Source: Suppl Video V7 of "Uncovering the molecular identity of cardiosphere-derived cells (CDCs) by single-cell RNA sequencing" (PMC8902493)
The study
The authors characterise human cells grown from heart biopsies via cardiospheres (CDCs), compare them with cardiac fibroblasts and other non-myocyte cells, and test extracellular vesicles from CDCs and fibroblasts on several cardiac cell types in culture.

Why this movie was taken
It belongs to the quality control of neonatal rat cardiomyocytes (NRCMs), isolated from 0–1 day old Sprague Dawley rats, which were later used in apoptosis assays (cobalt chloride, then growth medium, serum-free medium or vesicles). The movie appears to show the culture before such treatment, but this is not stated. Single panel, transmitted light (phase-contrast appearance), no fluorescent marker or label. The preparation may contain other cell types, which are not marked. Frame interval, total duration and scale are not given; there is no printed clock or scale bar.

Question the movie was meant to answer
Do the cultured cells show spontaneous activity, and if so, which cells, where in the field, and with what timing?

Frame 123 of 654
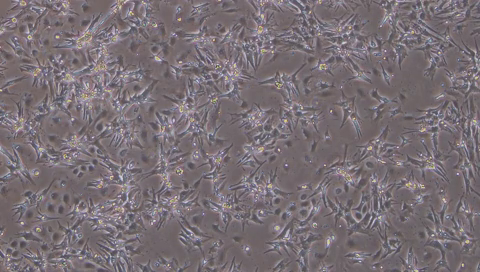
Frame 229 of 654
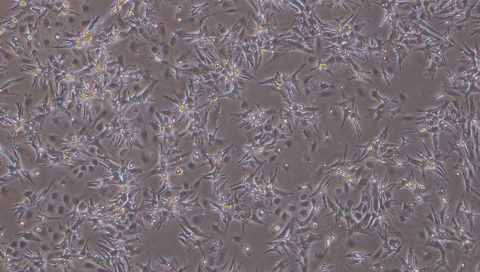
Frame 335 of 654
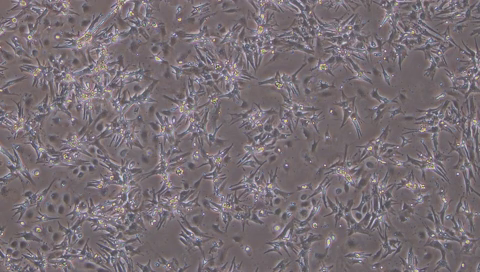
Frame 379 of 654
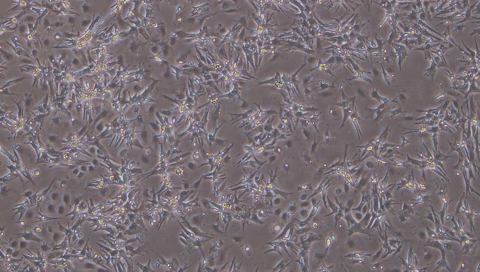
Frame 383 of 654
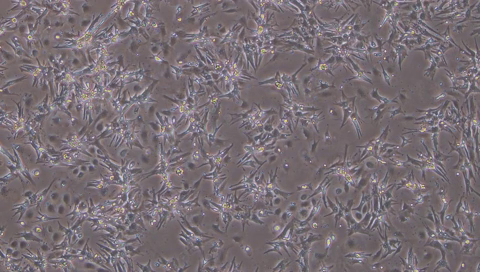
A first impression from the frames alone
Coupling seems to remember the pause: similar beat spacing fails before it and conducts after it. Seen: before the pause the patch fails after preceding network intervals of 16-19 frames (beats near 40, 71, 203, 232, 249), yet answers the beat near 215 after only 12. After the pause it answers at intervals of 13, 15 and 16 frames for several beats, then fails again during sustained 12-13 frame beating. The immediately preceding interval therefore does not predict success, and the failure at 71 comes despite 47 frames without a patch contraction. Inference: a slower variable, such as sodium or calcium load, action-potential memory, gap-junction gating or slow recovery of excitability, is reset by rest and drifts back with activity. A plain rate-dependent block is too simple. The single movie contains only one pause.

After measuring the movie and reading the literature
Heart-cell patch follows neighbours better after a rest
In one dish of newborn-rat heart cells, a small patch answered 6 of 17 beats of the surrounding cells; after the whole culture paused it answered 8 of 8, five of them at ordinary beat spacing, and then only 1 of 7.

The decisive tests, imposed pauses with fixed-rate pacing and a voltage or calcium recording, cannot be run on this movie, so the cause is untested. What is seen is motion in one patch across one pause.

A small cluster of cells sits in a gap in the beating network. Matching each frame to the contracted shape separates patch from network. The patch contracts all or none, with five of six sub-areas in full agreement and one relaxing only partly in fast runs.

Before the pause the patch answered 6 of 17 beats, and answered and failed beats followed similar intervals (p = 0.91). The first reader's beats check out. After a 118-frame silence it answered 8 of 8, the last five at intervals of 12-22 frames, then 1 of 7. With patch rest matched at 10-20 frames, success was 0 of 4 before, 5 of 5 soon after and 0 of 1 later. These groups are small, dependent and chosen after seeing the data.

The last interval alone is therefore too simple. A decaying count of recent network beats plus patch rest predicts better (loss 0.37, 21 of 28, decay chosen inside each fold) than last interval plus rest (0.63, 17 of 28). A simulation without longer memory gives the five-beat run in 0.4% of cases. Delays were also shortest after long rests.

Several results pull the other way. Beats 40, 52 and 69 failed soon after a quiet stretch, and including the early beats weakens the model. Two intervals of memory already reach 22 of 28 with patch rest, and that simulation gives the five-beat run in 3%. Late block coincides with faster beating. Timing is good only to 2-4 frames. So a weak junction tired by recent traffic and restored by rest is the best reading, at about 60%; how long its memory is stays open.

A free-running patch pacemaker failed to reproduce the shared silence and restarts, but an entrained one was not tested. The patch's own past contractions predict nothing, hinting that blocked beats count; that is inference.

The paper uses the video only to show beating, and its NRCM figure, S12, has no beat timing. The nearest paper opened, PMC3123623, shows loss and recovery of synchrony across fibroblast bridges, without hysteresis. What remains new is one example of better following after rest, a modest new case of a known kind.

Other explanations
1. Patch as its own pacemaker, coupled to the network and faster after the pause: about 15%. A free oscillator with its pre-pause intervals never reproduced the silence plus three coincident beats (0 of 200,000 runs), but only five intervals were available and an entrained oscillator was not simulated. Lags always 0-8 frames (train-shift p = 0.02; phase p = 0.04, n = 12), modest because cycles are 12-18 frames and timing is coarse.
2. Ordinary block near threshold with a memory of only one or two intervals: about 20%. One-interval version 0.4%, two-interval version 3% for the 5/5 run; all three phases together 0.01% and 0.4%. The joint pattern was chosen after the fact, so the two-interval version remains open.
3. Different wave direction or mechanical pull by stronger post-rest contractions: about 5%. Regional lags are mostly 0-1 frame, but exceptions of 3-5 frames exist at 69, 86, 99 and 569, answered and failed alike. Network amplitude does not predict (0.70). Early post-pause dips of the patch fall near network contractions, but most sub-areas return close to the relaxed image.
4. Compression or dropped frames: under 2% for the contrast, though single intervals may be off.

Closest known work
PMC3123623 (opened in passages), the nearest: rat cardiomyocytes joined by fibroblasts show delay and repeatedly lose and regain synchrony within 30 beats. Same: intermittent following between weakly linked cells. Differs: cell pairs with electrical recording, and no correlation between neighbouring synchronous and asynchronous periods (no hysteresis). Left as new: in one patch, 1:1 following after a pause at intervals and patch rests that failed before it.
PMC4452796 (opened in passages): neonatal rat monolayers, video motion, pauses over 3 s between bursts; no patch-level skipping in the passages read.
PMC517946 (opened in passages): synchronisation through narrow channels; no rest effect seen.
PMC5644204 (opened, no match). PMC6121112, PMC5874259, PMC10154624: search results only. PMC21500: could not be opened.
Established knowledge, not read here: Wenckebach block by slow recovery of excitability, concealed conduction, fatigue block relieved by rest.

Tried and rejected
Frame differencing alone: confused by compression and keyframe jumps. Predictors that failed: last interval, patch rest, network amplitude, time index, pause flag. Patch's own contraction history: worse than no skill. Long decays (250 frames): no better than no skill alone (0.73). Small contractions at skipped beats: none where the patch was relaxed. Wave-direction change: no consistent lag. Free-running patch: 0 of 200,000 runs. Patch rest <=20 frames as a matched comparison: narrowed to 10-20 frames because very short rests could be refractory.

